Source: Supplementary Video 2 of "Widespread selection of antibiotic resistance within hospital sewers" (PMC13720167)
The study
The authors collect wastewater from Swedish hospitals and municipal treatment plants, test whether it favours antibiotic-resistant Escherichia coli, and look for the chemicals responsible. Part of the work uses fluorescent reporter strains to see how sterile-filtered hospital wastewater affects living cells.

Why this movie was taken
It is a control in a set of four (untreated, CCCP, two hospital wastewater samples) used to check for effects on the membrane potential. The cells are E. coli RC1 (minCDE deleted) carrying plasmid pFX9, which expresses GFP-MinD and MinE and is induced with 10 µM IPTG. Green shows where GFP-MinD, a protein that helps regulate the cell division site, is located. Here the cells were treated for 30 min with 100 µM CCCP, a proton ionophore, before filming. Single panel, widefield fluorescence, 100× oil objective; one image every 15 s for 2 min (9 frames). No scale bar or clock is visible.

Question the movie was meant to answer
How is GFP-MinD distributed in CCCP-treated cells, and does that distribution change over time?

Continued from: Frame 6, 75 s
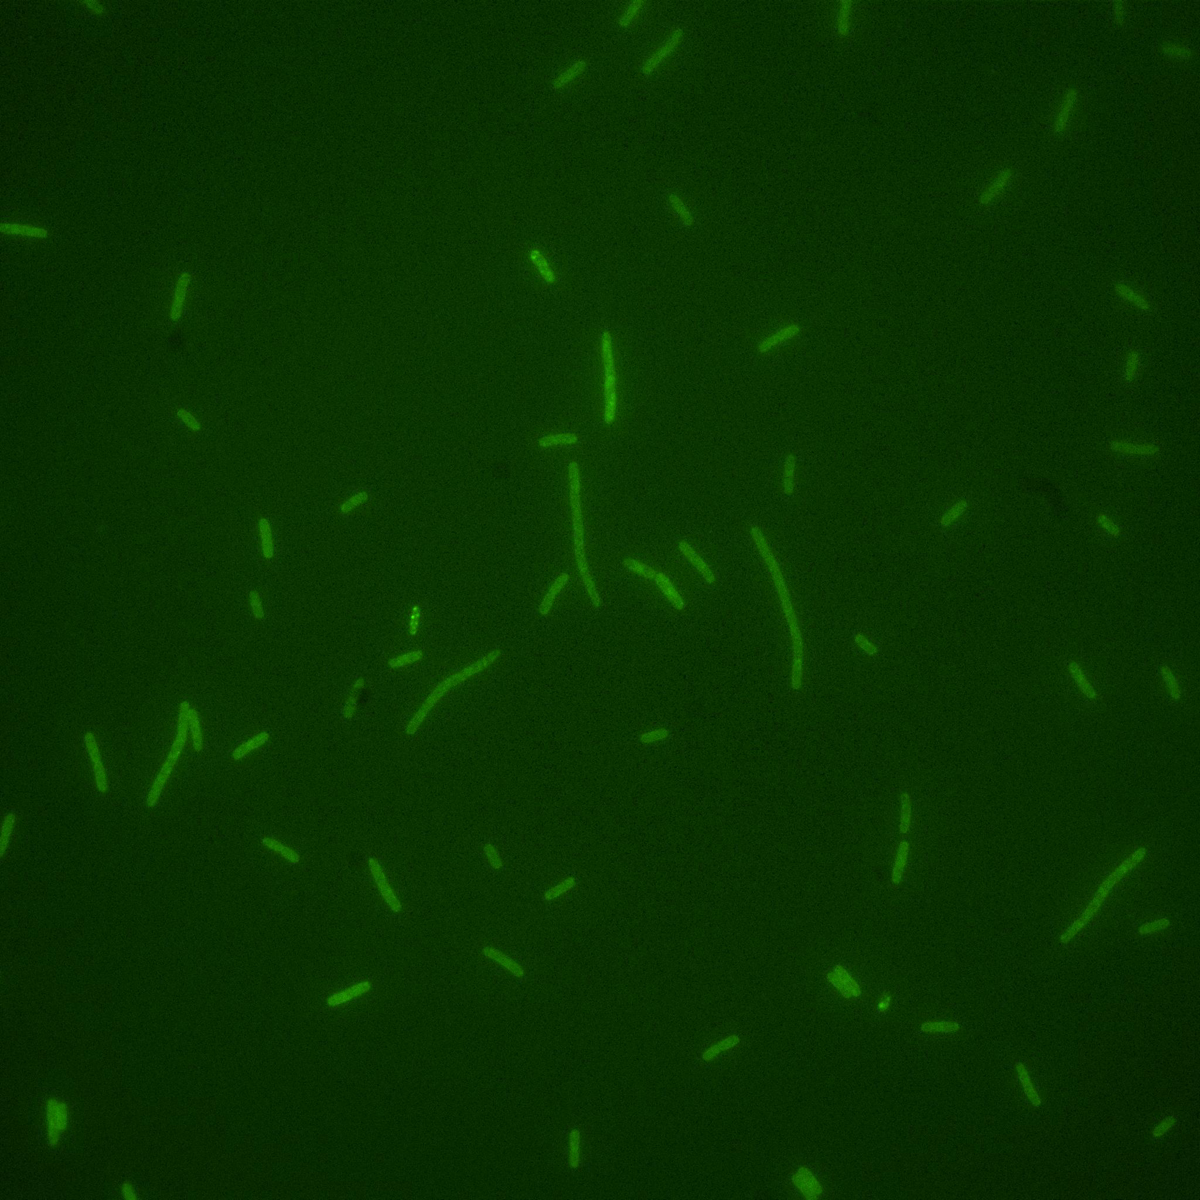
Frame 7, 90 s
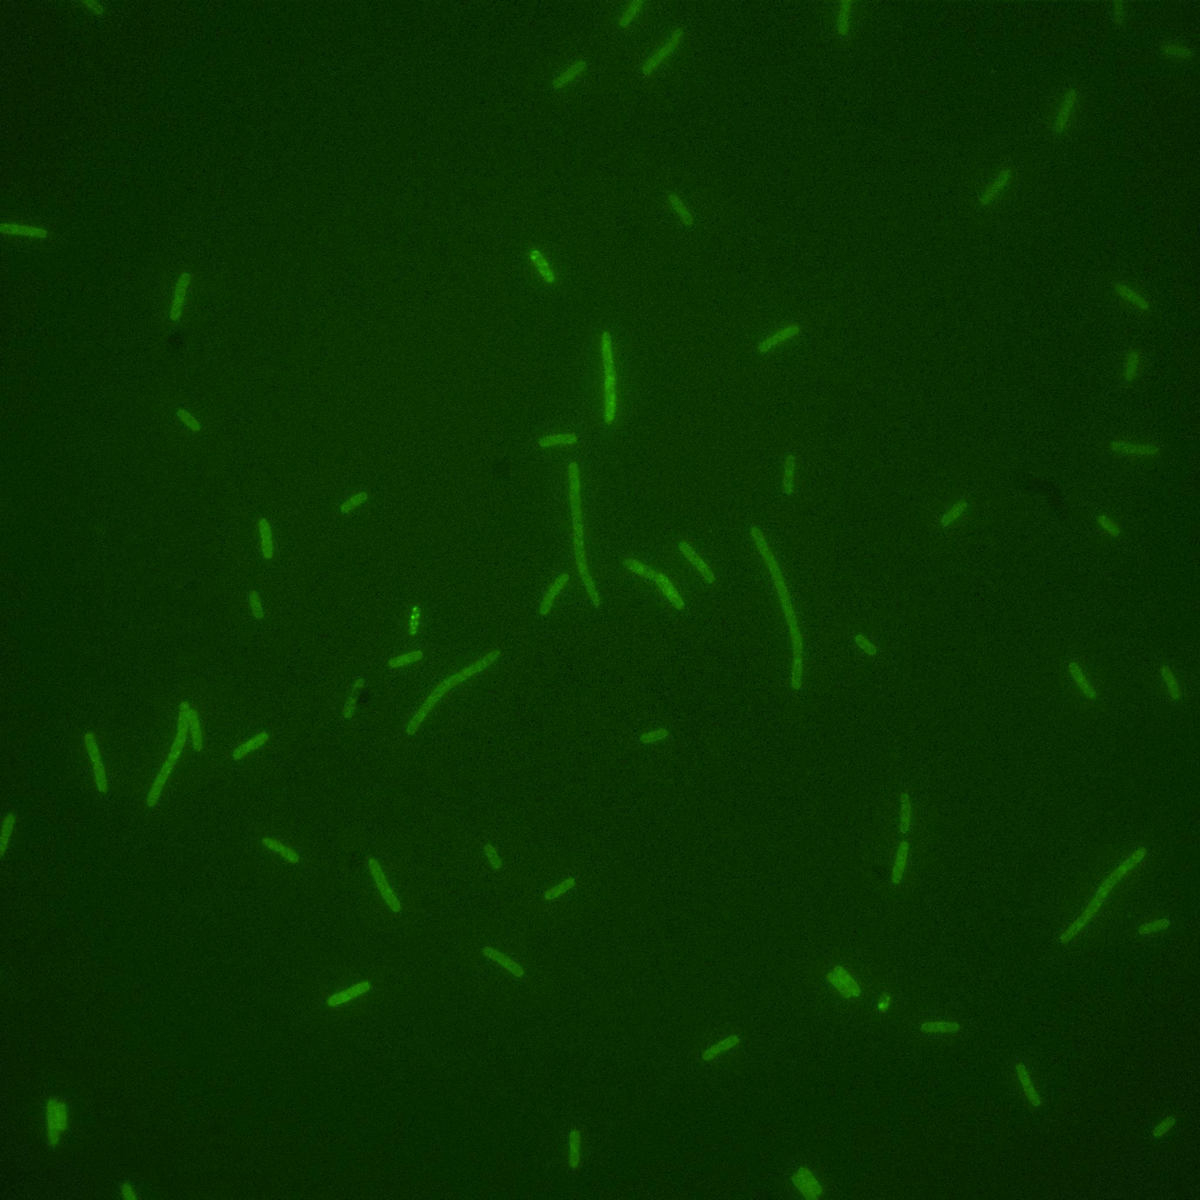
GFP-MinD did not visibly redistribute: rods and filaments remain nearly evenly filled, with no polar cap or band emerging by 90 s. The cells therefore show no sign of regaining Min patterning during filming, as expected if CCCP's effect persists.

The clustered spots keep their spacing in the short cell that lost diffuse signal early on, and the cell above the filaments keeps its polar spot. Because these small spots stay resolved, loss of focus is unlikely to be hiding caps or bands elsewhere. The clusters are confined to a few cells, so aggregation does not explain the missing pattern in the majority. A few cells in the companion untreated film also carry fixed spots, so CCCP is not needed to make them.

An unsuitable MinD-to-MinE ratio from the plasmid could also prevent oscillation, but most rods in that untreated film do build caps and switch poles. The reporter system can therefore oscillate, which makes the CCCP treatment the likely cause of the missing pattern here.

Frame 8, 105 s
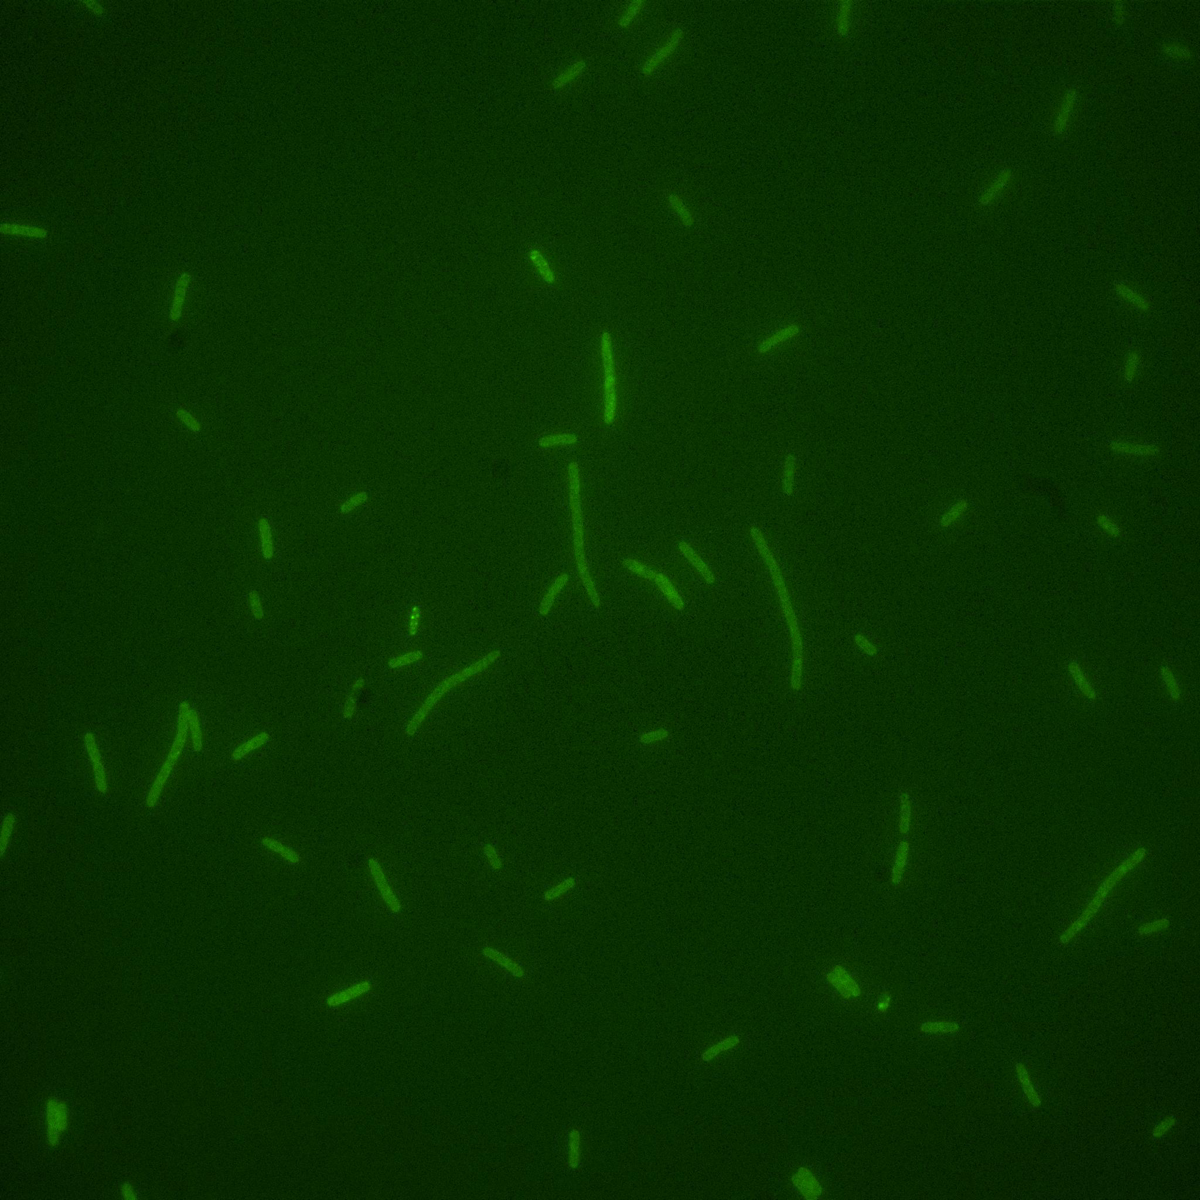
GFP-MinD did not visibly redistribute: rods still build no polar caps and filaments no bands, and the small loss of signal is again shared across the field, as expected from bleaching. The spotted cells, including a very short one beside the clumped pair, keep their clusters in place with no sign of dispersal or transfer to the other pole.

The evenness says more about the fault than the lack of movement does. A merely slowed cycle should still leave MinD gathered in caps or bands, lingering there, and most cells lack such zones altogether. What has failed is therefore the local accumulation of MinD, not only its timing. Weaker, less cooperative MinD binding after loss of membrane potential would fit, as would too little ATP for MinD to dimerise. Failed release by MinE would fit too: without MinE, MinD spreads evenly over the membrane (PMC1484588), which could look the same in widefield.

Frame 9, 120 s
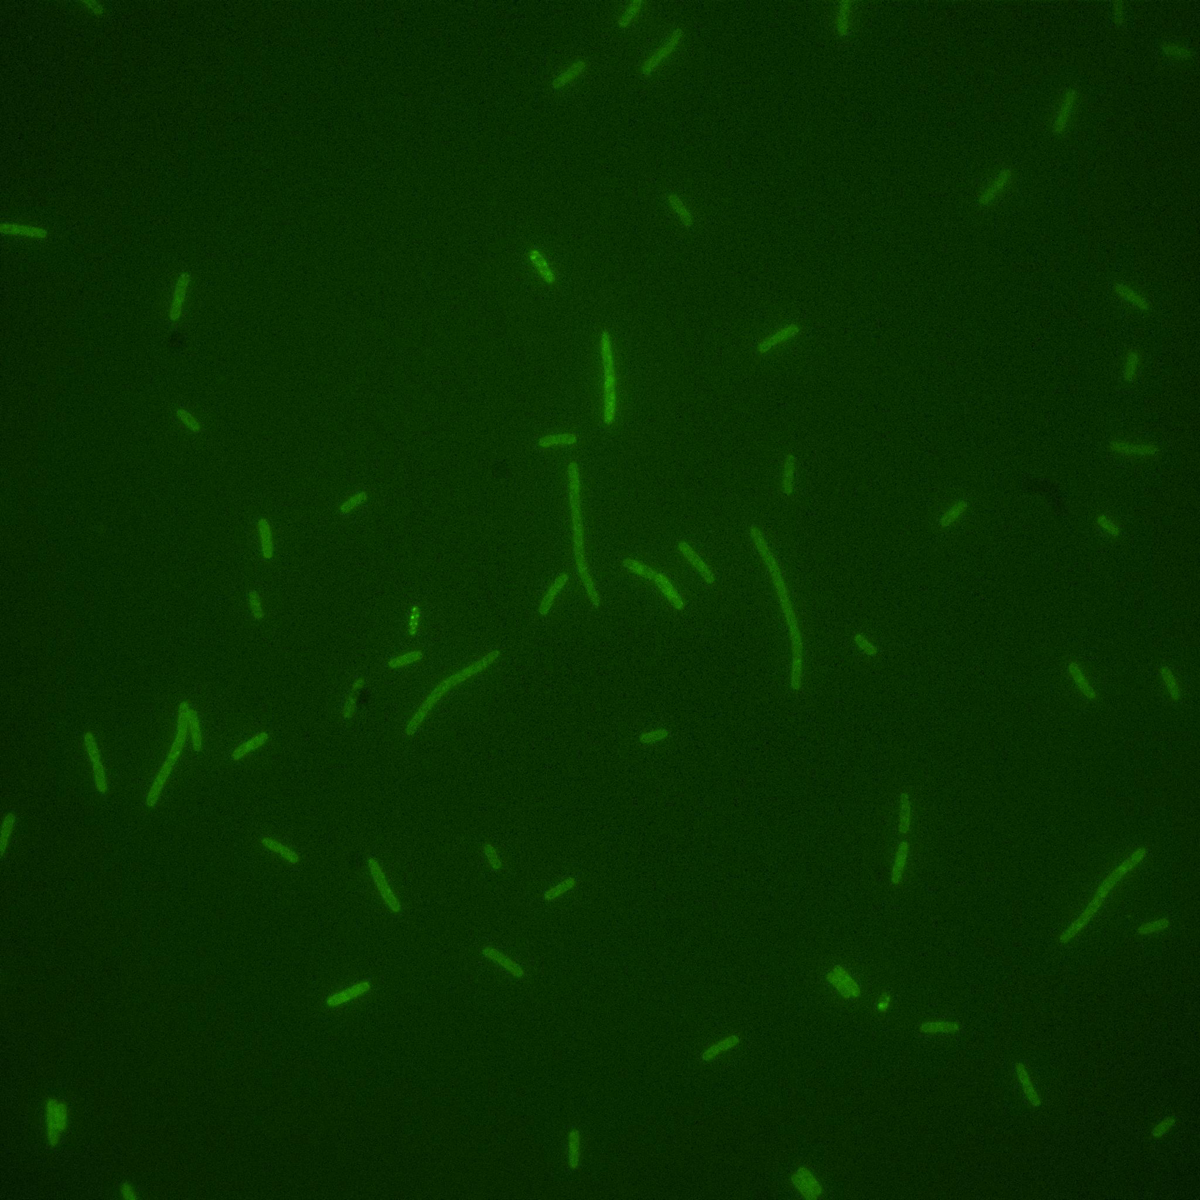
GFP-MinD did not visibly redistribute in this last interval, so over the full two minutes the rods never built polar caps and the filaments never built bands. In the companion untreated film, about 85% of isolated rods show caps at both poles within the same two minutes, many switching only once. These cells therefore show a lasting loss of Min patterning rather than a brief pause or an unlucky sampling window. The spotted short cells keep their clusters in place, and the middle filament stays mottled and brighter in the same half.

Lost membrane potential most readily explains weak MinD binding, but low ATP or failed MinE-driven release could also leave GFP-MinD looking even, and membrane-resolved imaging would be needed to choose. For the wastewater samples, this provides a reference for what disrupted Min patterning looks like, though a similar pattern there would not by itself prove depolarisation.

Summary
MinD binds the inner membrane when loaded with ATP, and MinE triggers hydrolysis and release. In energised *E. coli*, repeated cycles carry MinD from pole to pole, or form several zones in filaments. CCCP lets protons leak across the membrane, removing a membrane potential that, in other work, favours MinD binding (PMC3793866).

At 0 s, after 30 min in CCCP, GFP-MinD already filled most rods and filaments almost evenly, with slight mottling. From 0 to 120 s, rods built no polar caps and filaments no bands, so Min patterning was absent throughout filming. Its loss was not itself filmed. The gradual dimming shared by cells and background fits bleaching.

One bright short cell, saturated at 0 s, lost at least a quarter of its signal by 15 s and showed a row of spots from then to 120 s. A few other cells held fixed spots throughout. Weak MinD binding, low ATP or failed MinE-driven release could each explain the even majority; widefield cannot separate membrane from cytoplasmic protein.

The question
In CCCP-treated cells, GFP-MinD is spread along nearly the whole cell, mottled but without polar caps or bands, and this distribution does not visibly change over 2 min. A minority hold stationary spots. The movie answers this clearly at the scale of whole cells: 0 s shows the distribution, and 30, 60, 90 and 120 s show it persisting without transfer between poles. Missed timing is unlikely: in the companion untreated film, about 70–85% of isolated rods are visibly capped in any frame and about 85% show caps at both poles within 2 min, whereas none of 46 isolated rods measured here is comparably capped at any time. That contrast makes the CCCP treatment the likely cause. GFP-MinD still switches poles in both wastewater films, so those samples do not reproduce this state. The movie only partly shows where MinD sits, since membrane and cytoplasm are not resolved, and cannot show molecular exchange. Depolarisation and ATP are not measured here.

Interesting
1. The bright short cell faded faster than its neighbours while its spots stayed. The early drop is clear, but saturation at 0 s means the spots may have been present all along. The fade slowed over two minutes, as a fast-bleaching component such as autofluorescence would, though soluble GFP-MinD leaking from a damaged cell is possible. A very bright cell in one wastewater film also faded sharply between its first two frames to reveal spots, so CCCP may not be needed. Propidium iodide, with a second-channel check for autofluorescence, would help decide.

2. Fixed clusters occur in only a few cells, including the one above the filaments and a very short, possibly minicell-like one beside the clumped pair. A few untreated cells carry fixed spots too, so CCCP is not required. The difference between cells is clear; aggregation, perhaps linked to expression level or cell age, is a guess. Photobleaching recovery, IPTG titration and a DNA stain would test whether the clusters exchange, depend on dose, or favour DNA-free cells.

3. The middle filament stayed mottled and about 10% brighter in the same half throughout. The stability is clear; its cause is not. Nucleoids may exclude soluble MinD, small membrane clusters may persist, or the tapered dimmer end may simply be thinner. With the same plasmid, the ionophore indole left GFP-MinD in foci throughout the cell (PMC3793866). DNA and membrane stains with super-resolution imaging could distinguish these, and washing out CCCP would show whether the unevenness gives way to bands.

